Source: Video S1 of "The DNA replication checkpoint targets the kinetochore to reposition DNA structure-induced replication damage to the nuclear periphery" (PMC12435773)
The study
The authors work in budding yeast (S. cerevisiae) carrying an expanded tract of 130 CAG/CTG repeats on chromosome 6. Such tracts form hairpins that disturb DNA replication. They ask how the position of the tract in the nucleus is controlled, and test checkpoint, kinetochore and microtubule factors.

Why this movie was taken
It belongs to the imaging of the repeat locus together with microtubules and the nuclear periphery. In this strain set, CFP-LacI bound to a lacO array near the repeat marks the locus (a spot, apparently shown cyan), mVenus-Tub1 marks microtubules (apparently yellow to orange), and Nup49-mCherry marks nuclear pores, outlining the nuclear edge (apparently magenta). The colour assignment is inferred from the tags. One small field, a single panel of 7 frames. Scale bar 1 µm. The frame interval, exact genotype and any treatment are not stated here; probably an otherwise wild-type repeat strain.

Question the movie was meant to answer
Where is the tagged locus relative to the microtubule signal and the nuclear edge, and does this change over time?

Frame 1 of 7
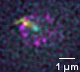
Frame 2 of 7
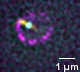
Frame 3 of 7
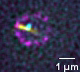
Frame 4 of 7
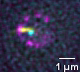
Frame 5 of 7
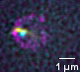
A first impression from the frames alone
The locus may stay about 0.7 µm from the envelope anchor of the filament in frames 1-4, so its early approach to the pole may be a reference-point artefact. Seen: the brightest Tub1 is not always at the envelope. In frame 1 the bright Tub1 base overlaps Nup49. In frames 2-4 the Tub1 peak lies roughly 0.2-0.3 µm inside the Nup49 patch where the filament starts. Measured by eye from that patch, the locus is about 0.65-0.75 µm away in frames 1-4 and nearer 0.55 µm in frame 5. The notes measured from the Tub1 peak and reported a drop from 0.7 to 0.4 µm between frames 1 and 2. Inference: the Tub1 peak may be the dense kinetochore-microtubule bundle rather than the pole body. The locus would then keep a nearly fixed radius, as expected of a centromere-linked site, with little early poleward travel.

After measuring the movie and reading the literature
Locus distance to filament base depends on reference
In one movie of one yeast nucleus, a tagged DNA spot looks as if it nears the base of a microtubule filament over the first four frames, but most of that net approach disappears if distance is measured from where the filament meets the nuclear envelope, although the spot still moves closer between frames 1 and 2.

The deciding test cannot be run: there is no pole marker, no depth information and no second cell. Everything below concerns one nucleus filmed every 5 s (Fig. S2B).

The question is whether the tagged site near the CAG repeat really approaches the base of the microtubule filament early on, or only seems to because distance was measured from the brightest tubulin. That brightest point lies inside the envelope: 0.17 µm in frame 1 and 0.23-0.31 µm in frames 2-4. Measured from it, the site goes from 0.65 to 0.46 µm between frames 1 and 4. Measured from the Nup49 patch at the base, it goes 0.78, 0.63, 0.71, 0.75 µm, and then 0.48 µm in frame 5. The reader's numbers are roughly right.

Two results go against the stronger reading. The drop between frames 1 and 2 remains with either envelope reference, 0.15 or 0.22 µm against 0.27 µm from the tubulin peak. Distance to the nearest envelope also falls, 0.81 to 0.63 µm over frames 1-4. So the reference shift explains the net change to the base (0.03-0.07 µm from the anchor, 0.19 µm from the peak), not the whole motion. In synthetic cells, measurement error alone reached the ring-based drop in 3-5% of frame pairs and the patch-based drop in 8-15%, the latter inflated by cells where the patch method failed. A separate blue-only anchor gave similar distances but from different points in three frames, so it is not independent proof, and colour bleed into the patch is not excluded.

The step needs no special mechanism. The paper's own mean squared displacement implies about 0.45 µm of motion in 5 s (Fig. 3B, read by eye). Tilt alone would need a change of about 36-42 degrees; frame 1 is dim, so some contribution is possible.

What the tubulin peak represents is untested. A dense bundle base with the pole at the envelope fits the paper's 0.20-0.27 µm tubulin-to-Mps3 gap and the tubulin running outwards in frame 1. A centromere leash is weaker: the array is some 44 kb from the centromere, and four positions cannot define it.

The paper describes the movie as travel along the filament to the periphery, without a trace; its mean site-to-pole distance of 0.53-0.62 µm makes these values ordinary. Earlier work already corrected for moving filaments. What remains new is a measurement caution for one cell.

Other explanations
1) Ordinary random locus movement produced the frame 1-to-2 step: its size is within the paper's MSD and it reverses by frame 4; 50%.
2) Focus or tilt: frame 1 is dim with an incomplete ring. A tilt change of about 36-42 degrees in 5 s would be needed for tilt alone, which is large but not excluded; 25% as main cause of the step.
3) Centromere tether keeping a fixed radius: array about 44 kb from CEN6. A CV of 8% would be rare (P = 0.007) if radii were independent draws from the paper's distribution, but frames 5 s apart are not independent, so this is weak; the radius also falls to ~0.5 µm in frame 5 and the authors propose centromere release; 15%.
4) Directed transport along the filament (the paper's reading): nearest-envelope distance falls overall, 0.81 to 0.43 µm over frames 1-5; but the spot is 0.18 µm to one side in frame 3 and 0.19 to the other in frame 4, and no control trajectory exists; 35%, undecided.
5) Colour bleed of Tub1 into the Nup49 anchor: blue-only distances are similar but come from other points in frames 1, 2 and 5, so bleed is not excluded for the patch; the ring crossing depends less on it; 15%.
6) z-stack: excluded by 5 s labels in Fig. S2B.

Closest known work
Nearest: PMC12435773 (source, opened): same cell; already plots Tub1-to-locus and Tub1-to-Mps3 distances. New here is only the frame-by-frame comparison of references in this one movie.
PMC6028458 (opened, passages): damaged DNA moves along these filaments away from the organising centre to the periphery; the filaments themselves move, and the analysis compensates for this. Same caution about a moving reference, other lesions.
PMC4086815 (opened, passages): cites CEN4-Spc42 480-630 nm in G1; CEN5-pole 362 nm in late anaphase. Other loci and stages.
PMC4096926 (opened, passages): locus-to-pole distances with Spc29-RFP, the direct marker missing here.
PMC7000754 (abstract only): classes of these filaments.

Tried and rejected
Z-stack reading. Tub1 outer half-maximum as anchor: in frame 1 it follows the cytoplasmic microtubule, giving 1.10 µm and a drop of 0.49 µm, against my reading but not a valid anchor. Blue-only anchor: a different pore cluster in frames 1-3 and 5. Calibrating the fixed-radius CV: failed through patch failures. Frames 6-7: CFP weak, frame 7 axis meaningless. My earlier statement that blue-only agreement makes colour bleed unlikely is withdrawn.

